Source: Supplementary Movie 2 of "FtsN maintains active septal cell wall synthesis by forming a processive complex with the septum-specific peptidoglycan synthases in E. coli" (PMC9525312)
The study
The authors use super-resolution imaging, photobleaching and single-molecule tracking in live Escherichia coli to study how FtsN, an essential division protein of the inner membrane, is organised and behaves at the division site, and how this relates to the cytoskeletal protein FtsZ and to synthesis of septal cell wall.

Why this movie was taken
It is part of the basic description of FtsN at midcell. One live, untreated cell of strain EC4564 is shown; its FtsN carries the green fluorescent protein mNeonGreen at the N-terminus (mNG-FtsN) and is the only FtsN made. Grey-white signal is mNG-FtsN. The yellow line appears to be the cell outline (not stated for this movie). Single panel. TIRF-SIM illuminates only the part of the cell near the coverslip, a strip about 500 nm wide, with about 100 nm resolution. Images every 1 s for 40 s, 50 ms exposure; clock in seconds at top left. Scale bar 500 nm.

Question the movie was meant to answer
How is FtsN fluorescence arranged at midcell, and does its position or brightness change over 40 s?

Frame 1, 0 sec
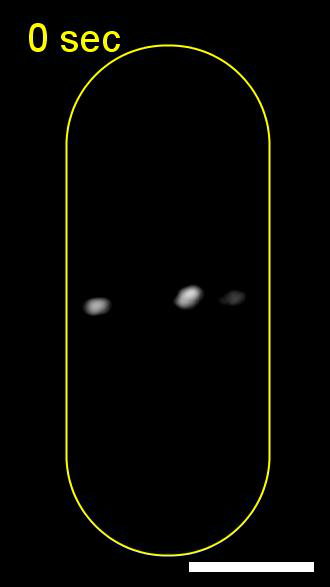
FtsN in this cell is gathered at midcell in separate patches rather than a continuous ring: mNG-FtsN forms three unequal clusters in a line across the short axis, about 550 nm from first centre to last, with a wide gap between two of them. Each is about 80-100 nm across, near the resolution limit, so its true size and inner structure are hidden. Patchy pseudo-rings of FtsN with densities of similar size were also seen by gSTED in E. coli (PMC6342862). The faintest may hold fewer molecules, or sit where the membrane curves away from the evanescent field. The rest of the division plane lies out of view, and the smooth outline cannot tell us how far constriction has gone.

From other work, FtsN crosses the inner membrane once. Its cytoplasmic tail binds FtsA, which tethers FtsZ filaments; its periplasmic E domain helps activate the septal wall synthase FtsWI; and its SPOR domain binds denuded glycan strands left by septal wall processing. FtsN could therefore follow FtsZ, follow the synthase, or stay on the wall.

The next 40 s should help separate these. FtsZ treadmilling, at about 30 nm/s, would carry a cluster right across this view; active synthase, near 8 nm/s (speeds in PMC10390529), would carry it about 300 nm; wall-bound FtsN should hold still. Each displayed frame behaves as a running average of about five 1-s images, so only changes that outlast about 5 s can be timed. A single frame shows only the arrangement.

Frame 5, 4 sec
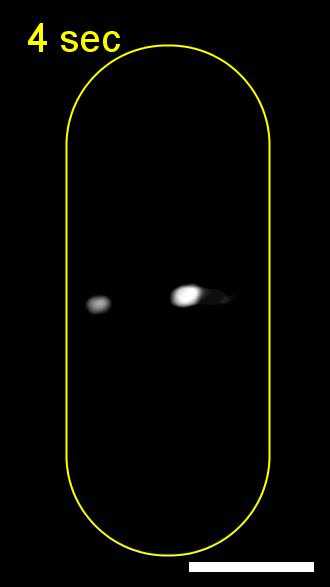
FtsN is redistributing among the clusters within seconds while the clusters themselves stay nearly in place. The middle cluster brightens until its core reaches display saturation at 3 s, while its faint neighbour fades until almost nothing is left. At 4 s a dim band of mNG-FtsN joins the middle cluster to the neighbour's former position. The isolated cluster across the gap brightens slightly by 2 s and then slips back, a smaller change.

Bleaching could contribute to the fading but cannot explain the gain. More likely, FtsN molecules are being captured at the middle site, from the neighbour, from the mobile membrane pool or from outside the view. The ramp itself is partly set by the 5 s averaging, so capture may have been more abrupt than it looks. The band could be FtsN spreading between sites, or FtsN lying between them in a single one of the averaged images; it is also weak enough to be a SIM reconstruction effect, so it does not show transfer.

The middle cluster's centre shifts only about 10 nm, against roughly 120 nm expected if it were carried at FtsZ treadmilling speed. Synthase-speed movement would give about 30 nm, so 4 s is too short to exclude slow motion.

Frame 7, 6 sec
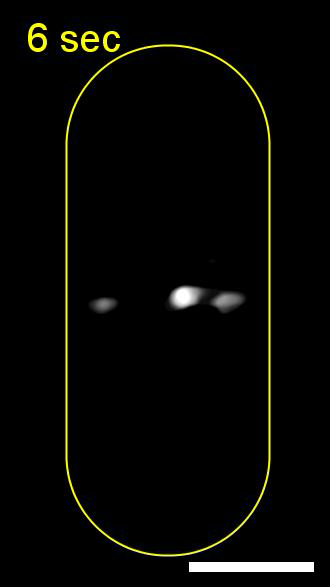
FtsN repopulates the site beside the middle cluster: at the far end of the dim band, mNG-FtsN brightens at 5 s and forms a clear cluster by 6 s, close to where the faint neighbour disappeared. With about 5 s of averaging in each frame, a strong arrival ramps up over several frames, so the capture itself may have been quicker. The return weakens bleaching as the cause of the earlier fading, and the band's far end now looks like the start of this growth rather than only a reconstruction effect.

The cluster brightens almost in place, about 165 nm from the middle one, so FtsN is probably being captured there from the mobile membrane pool. The middle cluster's total signal changes little while its core is saturated, so some transfer is possible but not shown. The site also lies near the edge of the illuminated strip, so FtsN coming around the envelope could contribute.

The isolated cluster dims and its centre shifts roughly 20 nm toward the middle one, which shifts about 10 nm the opposite way. Whole-cell drift cannot explain opposed shifts, but changes this far below the resolution, with changing cluster shapes and overlapping averages, do not establish synthase-speed motion.

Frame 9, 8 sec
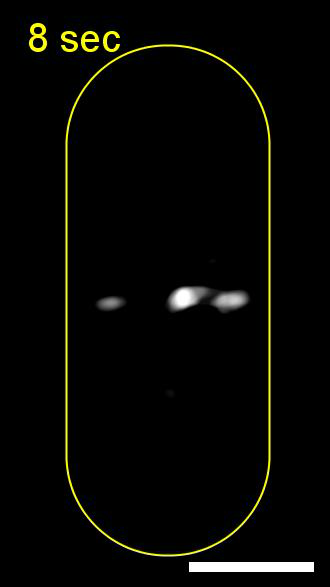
The isolated FtsN cluster now appears to travel along the division plane: it moves about 25-30 nm toward the middle cluster in 2 s, continuing its earlier shift, for roughly 50 nm in 4 s. Its leading and trailing edges advance together, so this looks more like translocation than one-sided growth, and the middle cluster's bright core holds its place, which rules out whole-cell drift. The earlier shift therefore looks more like real motion than I allowed. At about 12-13 nm/s, it falls between the quoted synthase and treadmilling speeds. So short a track, spanning little more than one averaging window, cannot assign a driver, and turnover of molecules at opposite ends could mimic movement.

The neighbour keeps gaining FtsN and extends about 15-20 nm on its outer side while its inner edge stays put, so capture or entry from around the envelope explains this better than transport. The middle cluster stays bright and develops a stronger shoulder toward the neighbour, and a dim bridge of about a fifth of the clusters' brightness now joins the two. FtsN present between the sites at some moment would produce this, but it does not show molecules passing from one to the other.

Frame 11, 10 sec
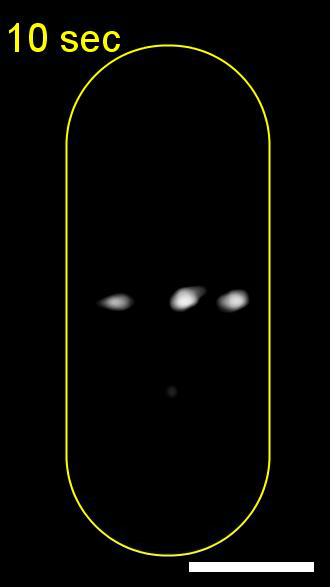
FtsN in the isolated cluster keeps shifting its weight toward the middle cluster, but now while gaining molecules. Its centre and leading edge advance about 25-30 nm and its signal rises by more than half between 9 and 10 s, while a faint tail holds the trailing edge nearly fixed. That looks less like a patch carried as a unit than at 8 s, although averaging over about 5 s would itself leave a tail behind a moving patch. FtsN capture ahead of the core could also produce it, as could molecules moving within an unresolved cluster.

The other two clusters become distinct again as the bridge vanishes by 9 s. The neighbour gains FtsN until 9 s, when it is about as bright as the middle one, then loses nearly a quarter by 10 s; its inner edge draws back while its outer edge stays put, so it shrinks onto its outer side with little sign of travel. The middle cluster keeps its place but dims by 10 s; loss of FtsN or bleaching could explain this.

A very faint spot lies about 360 nm from the division plane, first visible at 7 s. If real, it may be one or a few FtsN molecules outside midcell, but a single brief visit would persist through the averaging, so its fixed position does not show slow movement.

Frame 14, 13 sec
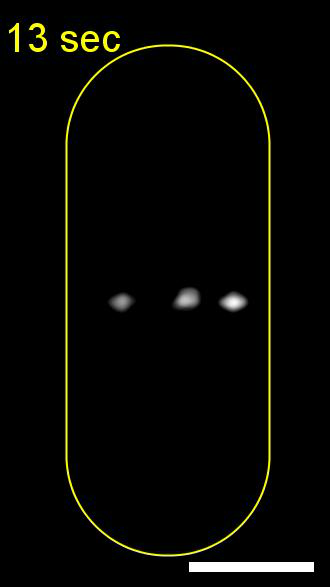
FtsN leaves the trailing side of the isolated cluster: the tail shortens by about 40 nm, mostly by 12 s, while the leading edge barely advances. The core shifts about 20 nm, nearly all by 12 s, then stalls as the cluster dims. With its tail gone, the whole patch has been displaced since 8 s, so the lagging tail at 10 s no longer counts against transport. FtsN gain in front and loss behind fits equally well. The uneven pace cannot separate drivers, because single bright or dim images entering the running average would make a steady run look jerky.

The other two clusters stay within about 10 nm of place while their FtsN content diverges. The middle one dims sharply between 11 and 12 s. Its neighbour first loses more than a fifth of its signal from 10 to 11 s, then becomes the brightest at 13 s mainly because its remaining FtsN is more concentrated: its peak rises about 15% but its total only about 7%. With no bridge visible and so small a gain, transfer from the middle cluster is not shown; exchange with mobile FtsN is enough.

The faint spot outside midcell is gone by 12 s. Having lasted no more than the averaging time, it could be a single brief visit, blinking or bleaching.

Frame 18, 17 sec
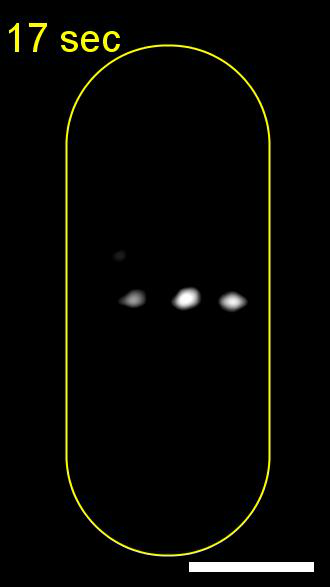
The isolated FtsN cluster keeps travelling along the division plane, and more steadily than before: it advances about 50 nm in 4 s, with leading and trailing edges shifting by nearly the same amount, while the other two clusters hold within about 10 nm. Averaged since 4 s, over more than two independent averaging windows, the cluster has moved at roughly 11 nm/s in one direction, much closer to active synthase than to FtsZ treadmilling. Biased gain in front and loss behind still cannot be excluded.

The stationary middle cluster regains FtsN and becomes the brightest by 17 s, while its neighbour dims only slightly, so most of the gain probably comes from mobile FtsN. Clusters in one ring thus behave differently; the fixed ones may be wall-bound, or contain oppositely moving molecules that cancel out.

A faint spot appears at 16 s about 175 nm from the division plane, on the opposite side from the earlier one, and shifts about 10 nm by 17 s. It may be a separate FtsN molecule outside midcell, but a spot this faint could also be a reconstruction effect, and the averaging hides whether it was really held in place.

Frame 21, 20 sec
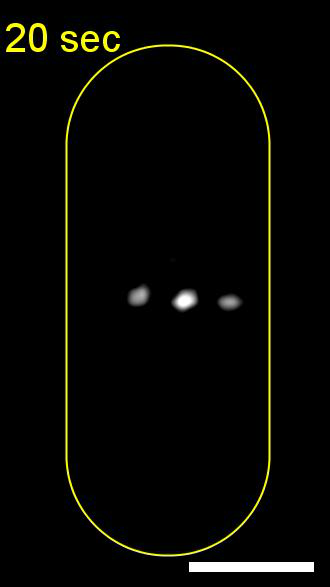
The isolated FtsN cluster continues along the division plane at close to active-synthase speed: its core advances about 20 nm in 3 s, roughly 7 nm/s, and its average since 4 s stays near 10 nm/s. The trailing tail disappears by 19 s while the leading edge advances only about 15 nm, so FtsN loss behind still contributes to the apparent motion. The core also shifts about 10 nm along the cell's long axis, probably a change in its unresolved internal distribution.

The outer neighbour loses FtsN signal, most sharply between 18 and 19 s, and its outer edge retreats about 20 nm. Uniform bleaching would have dimmed all three clusters; release, exit around the envelope or bleaching of a few molecules remain possible. The middle cluster stays bright but its core is at display saturation, so a modest gain or loss there could be hidden.

The spot outside midcell drifts nearly 20 nm between 16 and 19 s and is gone at 20 s. Four frames is no longer than the averaging time, so this is not a measured residence and could be one brief visit. A second, fainter trace appears from 18 s beyond the middle cluster, roughly 160 nm from it; at that strength it may be a SIM side effect of the bright cluster.

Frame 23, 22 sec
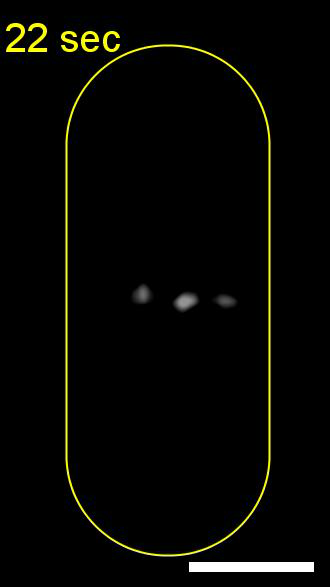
The ring's FtsN signal falls at all three clusters together. The middle one drops from display saturation to mid-range, losing about half its signal in 2 s, while the isolated cluster and outer neighbour each lose more than half, stepwise through 21 s. Earlier dimming was cluster by cluster; this shared loss points to a common cause such as bleaching, a focus or illumination change, or broad FtsN release. Exchange within the view cannot explain it. Because each frame averages about 5 s, a decline this fast means the newest images hold very little signal, so the underlying loss was more abrupt than the fading suggests.

Positions still change locally. The isolated cluster advances about 15 nm toward the middle one, again near active-synthase speed, while the middle cluster stays within about 5 nm of place. The outer neighbour, until now fixed, shifts about 15 nm inward: its outer edge retreats and a faint inner flank appears. The opposed shifts exclude whole-cell drift, but as the neighbour dims, FtsN loss on its outer side could mimic motion.

The trace beyond the middle cluster is gone by 21 s, leaving no detectable FtsN outside midcell.

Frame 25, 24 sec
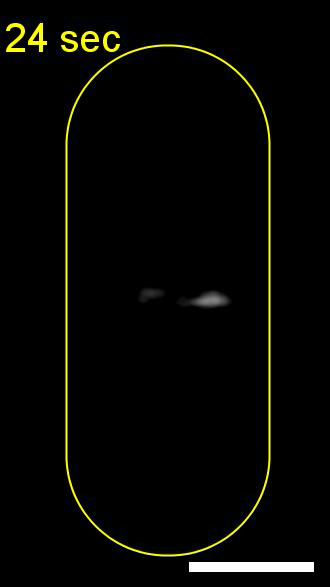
FtsN is replaced at new positions: the long-fixed middle site empties while signal returns between it and the outer neighbour. The middle cluster fades to a faint remnant in 2 s, still at its old position, so it was not carried off as a unit. Its loss runs at a nearly even rate from 20 to 24 s, as a 5 s average would show if the site had emptied abruptly at about 21 s. A bridge appears at 23 s, and by 24 s the neighbour is the brightest cluster, its peak more than 50 nm further inward.

The signal added at 23 and 24 s is centred about 85 nm inward of the neighbour's old place, so the peak's jump is new FtsN appearing there while the older position drops out, not a patch moving at treadmilling speed. The gain also begins about 2 s after the middle site starts to empty, which makes direct transfer less likely than separate capture from the mobile or out-of-view pool, though it cannot be excluded.

The neighbour's recovery weakens my 22 s idea of a common cause such as bleaching or an illumination change. The middle site's dispersal also shows that a fixed cluster need not be a lasting assembly.

The isolated cluster keeps dimming and stretches toward the middle. Its centre advances roughly 30 nm, faster than before, but its changing shape makes that speed unreliable.

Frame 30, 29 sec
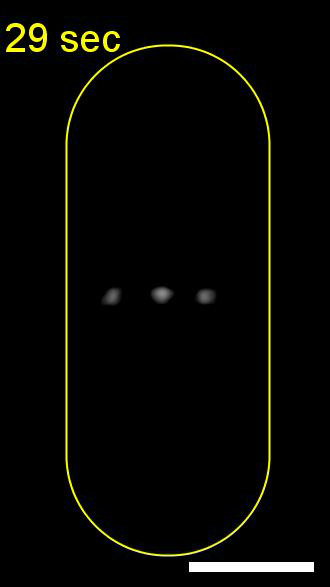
FtsN rebuilds the ring's pattern around different sites. The middle site's remnant is gone by 25 s and nothing replaces it, while a new mNG-FtsN cluster appears behind the travelling, formerly isolated cluster, from a trace at 25 s to a clear patch at 26 s. It brightens almost in place, about 195 nm behind and roughly where the traveller was at 8 s, so it is probably capturing mobile FtsN. Denuded glycan left along a synthase track could offer binding sites, but that is a guess.

The travelling cluster regains FtsN and advances about 45 nm. Half of that comes in the first second, as its trailing side fades; it then slows to about 5 nm/s, though its average since 4 s stays near 10 nm/s.

The outer cluster peaks at 26 s, then dims while the other two brighten, so uniform bleaching or an illumination change cannot explain the divergence. Its outer edge retreats about 55 nm while its inner edge holds until 28 s, so its 20 nm inward shift mainly reflects one-sided FtsN loss.

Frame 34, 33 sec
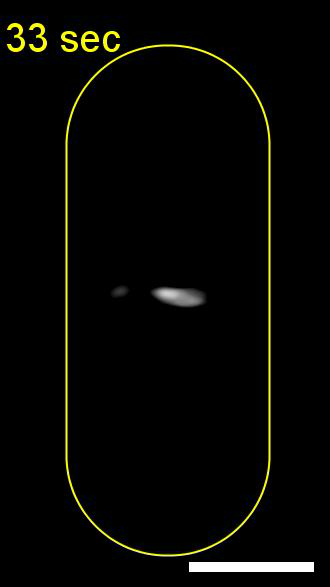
FtsN reappears in the gap along one side of the ring, so separate clusters merge into an apparently continuous band. The former traveller brightens first; the outer cluster dims and retracts its outer edge by about 30-40 nm, mostly by 31 s, as a weak bridge appears. Within the next second mNG-FtsN fills the space between them, forming a roughly 220 nm band that brightens further by 33 s. The signal added at 32 and 33 s is broad and centred between the two clusters, near the middle site that emptied earlier, while older signal at the traveller and outer positions is still included in the 5 s average. The arc may therefore be successive positions overlaid rather than one continuous structure, or several close clusters. The band gains more signal than the dimming clusters lose, so transfer alone is unlikely; capture from the mobile or out-of-view pool probably contributes.

The traveller's brightest part advances about 20-30 nm, but its trailing edge stays fixed, so FtsN gain ahead explains this better than transport.

The newer cluster behind it nearly vanishes by 32 s, then partly recovers. Its centre shifts inward about 30 nm in 4 s, near synthase speed, but fading and reshaping could mimic movement. Its near-loss shows that FtsN captured behind the traveller was not held stably there.

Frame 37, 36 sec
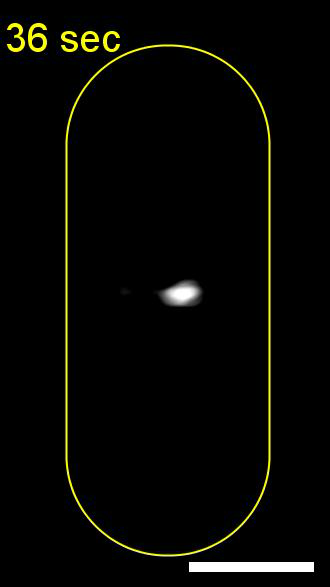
FtsN signal in the apparent arc resolves into one dense cluster within about 3 s, so the arc was a transient state rather than the start of a closed ring. Both ends draw in, the traveller's trailing side by about 30 nm and the outer side by about 15 nm, while mNG-FtsN builds up between them until the core reaches display saturation at 35 s. The peak jumps roughly 40 nm in the first second, then moves only about 10 nm more. This suits new capture in the centre better than steady transport, and the drawing-in of the ends may simply be older positions leaving the 5 s average, so molecules need not have moved inward. The traveller can no longer be followed as a separate object.

The net gain looks too large for compaction alone or for supply from the dimming cluster behind, so mobile or out-of-view FtsN probably contributes. The forked outer end at 34-35 s, and the cluster's later widening along the cell's long axis, could be two or more FtsN groups slightly offset along that axis, present together or one after another within the average.

The cluster behind drops to a trace by 34 s and then moves only about 10 nm, which weakens the synthase-speed motion I suggested at 33 s.

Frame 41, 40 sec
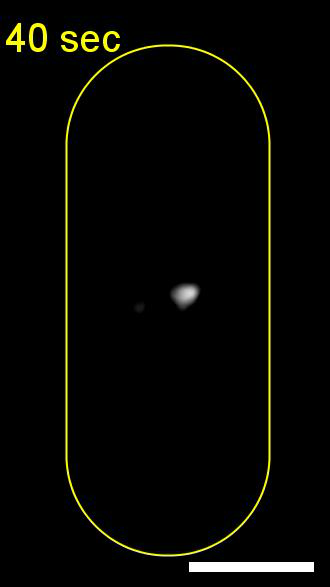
FtsN leaves the dense cluster within a few seconds of its peak, so this concentration was as transient as the arc before it. mNG-FtsN falls in steps: the largest between 37 and 38 s, almost none to 39 s, then another clear drop by 40 s, to about half the 36 s level. The side nearer the faint site draws in about 50 nm while the opposite edge retreats only about 10 nm, so the roughly 25 nm core shift mainly reflects one-sided loss. FtsN release, exit from view or bleaching could each explain the dimming.

The trace left behind is gone by 37 s. A faint spot appears at 38 s about 85 nm away and is brighter by 40 s, after shifting only about 10 nm. This suggests new FtsN capture too small to account for the main loss, but within a 5 s average its apparent stillness is not evidence of binding. It lies about 55 nm along the cell's long axis from the main core, and the cluster extends a point toward the same side, supporting slightly offset FtsN groups.

Over 40 s, patchiness persists while individual patches do not. One patch moved near synthase speed for a while, but this movie cannot identify its driver.

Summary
FtsN is an inner membrane protein known from other work to bind FtsA inside the cell, help activate the wall synthase FtsWI outside the membrane, and bind denuded glycan. In this cell it forms a changing set of patches at midcell. mNG-FtsN starts in three clusters (0 s). A lost outer patch reappears by 6 s, and patches then gain and lose FtsN unequally, so uniform bleaching cannot explain the changes. The isolated patch travels about 260 nm in one direction by 29 s, averaging about 9 nm/s, while the middle site holds its place until signal falls at all three patches from 21 s and it empties by 25 s. A new patch appears behind the traveller at 25–26 s. Signal joins into an apparent arc at 32–33 s, becomes one dense cluster by 36 s, then halves by 40 s. Displayed frames behave as running averages of about 5 s, so bridges and the arc may be successive positions overlaid, and second-by-second speeds are not reliable. Exchange with mobile or out-of-view FtsN probably drives much of this. One-sided gain and loss could mimic some of the travel.

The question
The movie answers clearly for the visible strip of this one cell. FtsN is arranged in discontinuous patches, usually one to three (0, 8, 20, 29 and 40 s); the brief arc at 32–33 s may be unresolved or time-overlaid clusters. Both position and brightness change. The isolated patch advances from 0 to 29 s, long enough to outlast the averaging, at a pace much nearer active synthase (about 8 nm/s) than FtsZ treadmilling (about 30 nm/s; PMC10390529), while the middle patch stays put through 22 s and rises and falls in brightness. Single-molecule work reports directional FtsN only in the slow population (PMC10390529), which fits but is not tested here. The movie answers only partly for the whole ring, since most lies out of view, and it cannot identify the driver, separate FtsN exchange from local bleaching, or give residence times of a few seconds.

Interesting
1. One ring holds moving and nearly stationary FtsN patches together (8–22 s). They could be synthase-linked and wall-bound populations, or the fixed patch could contain opposed movers. The difference is convincing here; its cause is a guess. Tracking FtsN together with FtsW, with synthesis blocked or the SPOR domain removed, would test this.

2. Neighbouring patches repeatedly sit about 165–200 nm apart (0, 6, 20, 29 and 40 s), even though their sites shift. Something might space FtsN assemblies, but this is close to typical SIM pattern periods, so reconstruction artefacts or chance are possible. Confidence is low. Measuring many cells, with single-molecule localisation as an independent method, would test it.

3. The dense late cluster (36–40 s) forms within roughly 10–15 nm of the middle site emptied by 25 s, and the signal added at 32–33 s is already centred there. A persistent wall or FtsZ feature might recapture FtsN, but the traveller was also heading there. Confidence is low to moderate. Longer two-colour movies with FtsZ or labelled new wall could show whether emptied sites refill more often than chance.

